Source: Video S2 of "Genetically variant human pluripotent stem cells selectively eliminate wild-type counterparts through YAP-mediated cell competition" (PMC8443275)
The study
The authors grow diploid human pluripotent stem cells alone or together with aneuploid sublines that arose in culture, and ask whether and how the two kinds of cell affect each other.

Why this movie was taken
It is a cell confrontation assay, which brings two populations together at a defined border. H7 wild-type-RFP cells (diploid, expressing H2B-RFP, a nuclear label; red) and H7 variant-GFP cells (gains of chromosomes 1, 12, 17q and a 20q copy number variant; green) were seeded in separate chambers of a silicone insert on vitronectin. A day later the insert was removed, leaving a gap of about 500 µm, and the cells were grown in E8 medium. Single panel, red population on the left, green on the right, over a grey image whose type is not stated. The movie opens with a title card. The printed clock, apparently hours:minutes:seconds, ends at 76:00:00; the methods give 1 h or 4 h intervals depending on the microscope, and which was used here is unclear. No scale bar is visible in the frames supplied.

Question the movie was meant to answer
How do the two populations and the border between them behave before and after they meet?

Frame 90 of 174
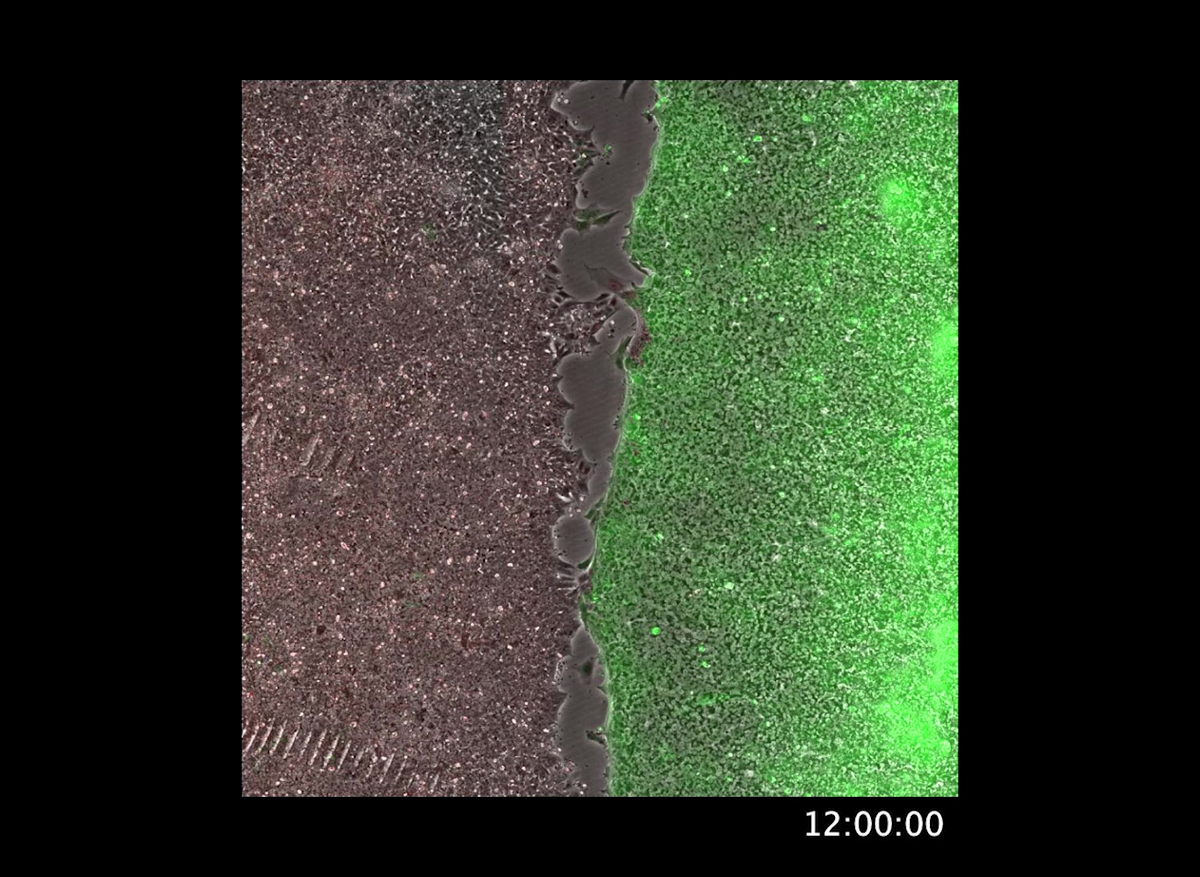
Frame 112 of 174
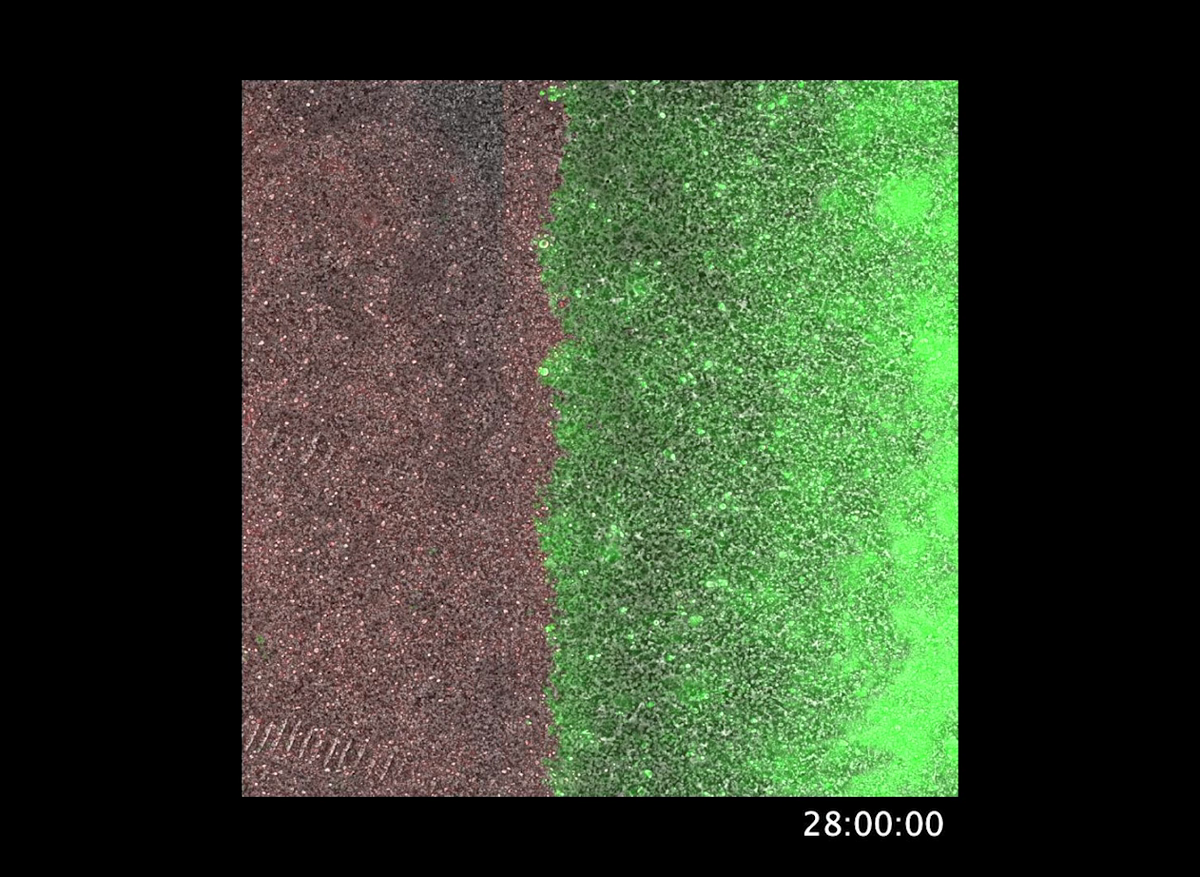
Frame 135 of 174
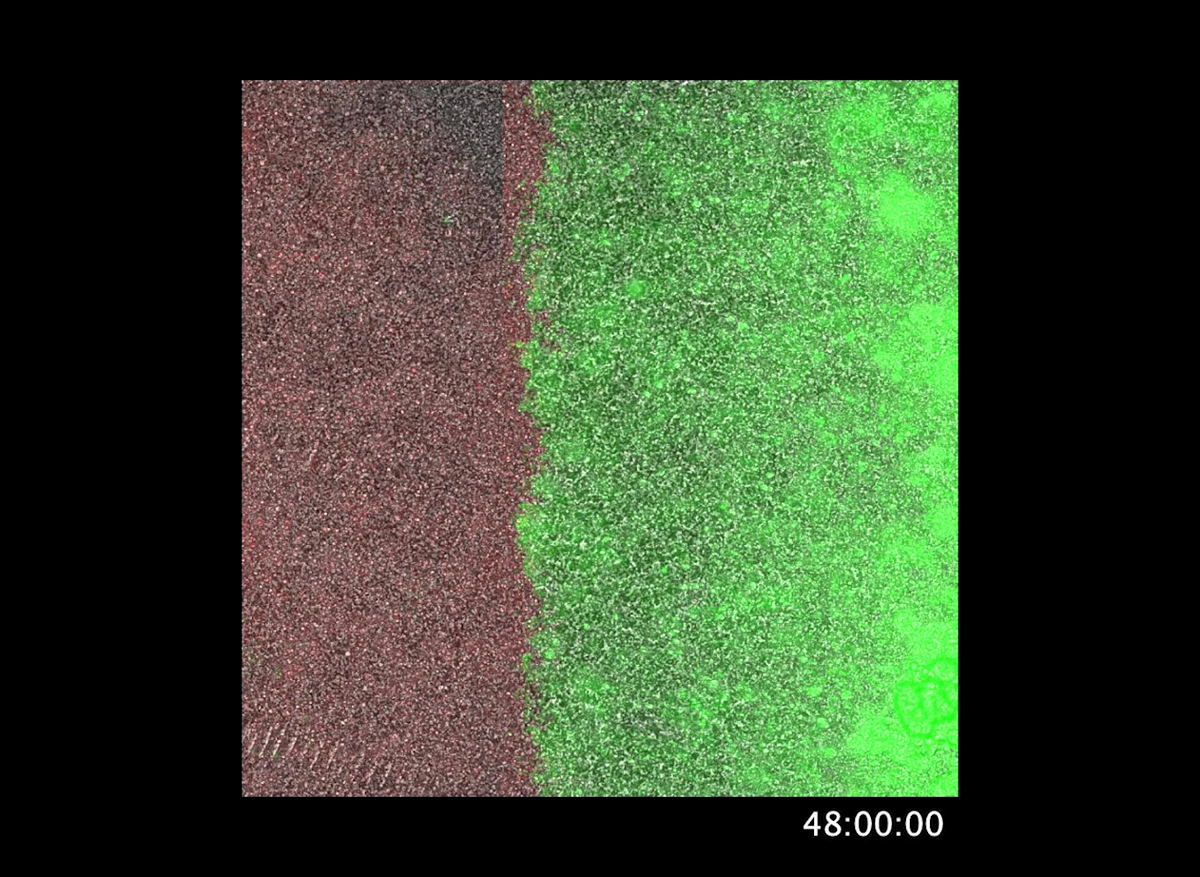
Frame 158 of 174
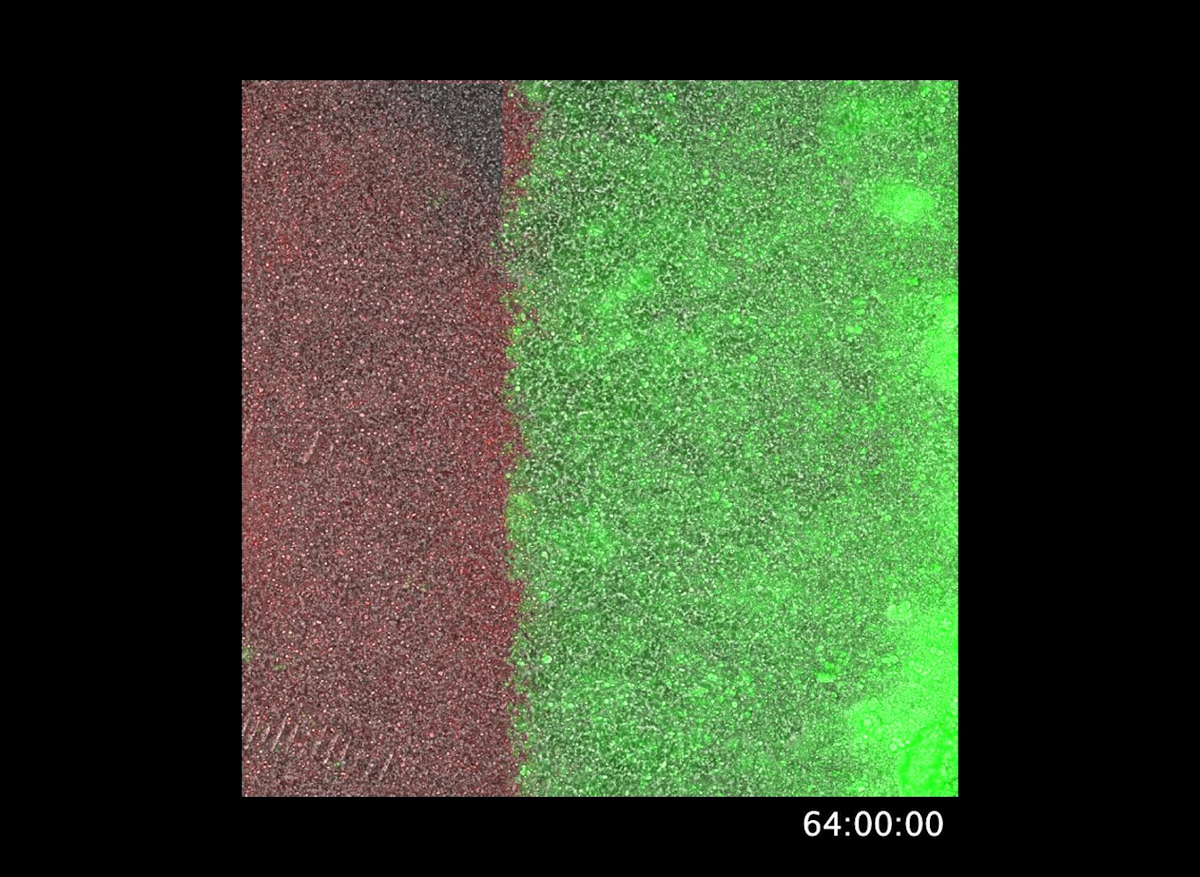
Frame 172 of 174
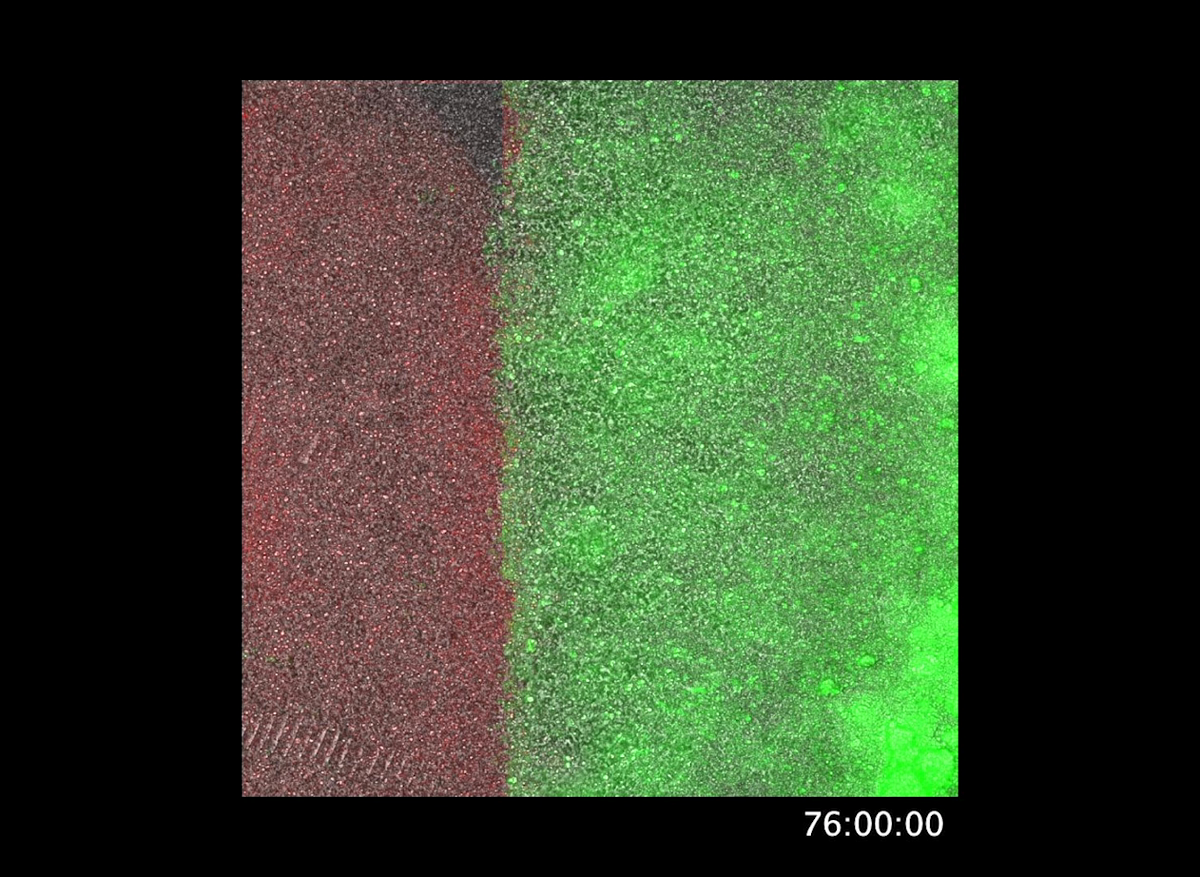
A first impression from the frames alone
The border does not stall after contact: variants displace wild-type cells at a slow, roughly steady pace for about 50 h. Seen: after the gap closes by 24 h, the border keeps moving into the wild-type side along nearly its whole length, by roughly half the starting gap between 28 and 76 h, with little mixing. The narrow RFP-positive strip between the fixed image-tile edge and the border is progressively lost, so the shift does not depend on judging the ragged outline. Knowledge: matched confluent sheets that meet usually hold their border, and the companion wild-type confrontation is described in the notes as nearly stationary. Inference: the variants keep a lasting advantage at confluence. If wild-type cells were only being compressed elastically, their resistance should rise and slow the border. The near-constant pace suggests that wild-type cells are also being removed, are flowing away, or are yielding plastically.

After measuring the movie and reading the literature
Variant stem cells keep pushing normal cells back
In one movie, after two sheets of human stem cells meet, the genetically abnormal sheet moves into the normal one at an almost unchanging pace for two days while normal cells near the border crowd together; the source paper already reports the push-back, though I found no rate in it.

What cannot be tested comes first: this is one field of one wild-type/variant confrontation, with no replicate movie, density-matched or label-swapped pair, or nuclear count. The movement is seen; its cause is not.

When the diploid and aneuploid sheets meet, the line between them does not settle. The gap is closed by 20 h. From 28 to 76 h the border moves 44 px into the wild-type side, just over half the starting gap, leftward in 12 of 12 four-hour intervals. The rate is 0.93-0.97 px/h without slowing, though one threshold favours slight acceleration. Red signal alone gives 1.04 px/h, and the red strip beside the fixed tile seam shrinks from 54 to 10 px, so drift and GFP brightening do not explain it. The border is ragged late on, with some mixing.

The single control pair behaves differently but not perfectly still: 6 of 12 intervals leftward with one threshold, 10 of 12 with another, and no significant motion by 60-76 h.

The first reader inferred from the steady pace that cells must be removed, flow away or yield. That does not follow, because growing variants may push harder as resistance rises. The pixels support local crowding: at fixed columns, red signal near the border grew more than red signal farther off in 12 of 12 row blocks. Tracking suggests wild-type cells near the border retreat while those 150 px away do not. Split by rows, this holds at 22 px in 4 of 4 blocks at 60-76 h but only 2 of 4 at 44-60 h, so I claim it only for the last 16 h. In that window cells 22 px ahead move more slowly than the border, which leaves room for death or overgrowth at the front, but the front is unresolved. Total red signal does not fall; it is a poor cell count, so loss is neither shown nor excluded.

Genotype is not isolated. Before contact only the variant edge was advancing, and density differences alone can move borders between identical sheets, though those stop after 15-20 h.

The source paper already states the result: wild-type cells pushed back over 52 h, a control boundary in a similar position, crowding, and caspase spreading inward (Figure 2; Figure S4D; mmc9). I found no rate there. Lasting displacement is described for Ras-modified cells, and displacement with compaction for scribble-deficient cells. What remains is an unplotted, near-constant rate in one field.

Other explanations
1. Unequal starting density or spreading, not genotype. For: asymmetry before contact; identical MDCK sheets displace each other when density differs. Against: those stop after 15-20 h and this border did not slow over 48 h; the paper gives 5x10^4 cells seeded. Needs a density-matched pair; not available. About 25% as main cause.
2. Border advance by replacing wild-type cells at the front (death, overgrowth or intermixing). For: at 60-76 h, 4 of 4 blocks show wild-type cells 22 px ahead retreating more slowly than the border; variants 70 px behind hardly move; mixed specks. Against: windows do not reach the front, and a flow falling with distance could reach border speed at it. About 35% as a substantial contributor; compatible with the main account.
3. Elastic compression alone. Not excluded. The first reader's argument fails: resistance may rise while the push rises too, and only a near-border band was strongly affected. Elastic and plastic yielding cannot be told apart here.
4. Block sliding of the wild-type sheet. About 5%: pooled flow is about 0 at 150 px from 44 h.
5. Artefact of drift, GFP brightening or threshold. Under 3%.

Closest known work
Nearest: PMC8443275 (source, opened): same cells and assay, displacement over 52 h, crowding and death. New here is only the approximately constant rate and a late, uneven flow profile in one field.
PMC9276766 (opened): identical MDCK sheets with density or size mismatch displace for 15-20 h then stop; it says this is in contrast to heterotypic collisions, citing Moitrier 2019. Same contrast, other cells.
PMC7757824 (opened): summarises Moitrier 2019 (HEK wild type against Ras): common interface velocity after collision, cell velocities decaying exponentially from it. Similar to the late flow here, other cells. Moitrier 2019 itself not opened.
PMC4848481 (opened): wild-type MDCK displace scribble-knockdown cells, homotypic pairs do not; contact-line displacement plotted, compaction and death. Different pair, contact-triggered migration.
PMC9325404 (opened): protocol for this hPSC assay; passages read give no border speed.

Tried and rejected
Grey-image displacement mapping had weak peaks (0.04-0.16) and was replaced by red and green patterns. Frozen-pattern test: wild-type correlation fell from 0.30 (4 h lag) to 0.09 (32 h), so a fixed pattern does not dominate. Red enrichment measured relative to the moving border (1.09 to 1.34) could be affected by tile shading as the band crosses the seam, so I replaced it with the fixed-column test. My earlier claim that enrichment matches the flow gradient is dropped: the fixed-column values are larger and vary twofold along the border. Fixed-threshold control motion is partly RFP brightening. Literature searches for hPSC border kinetics and constant-velocity interfaces gave nothing closer.

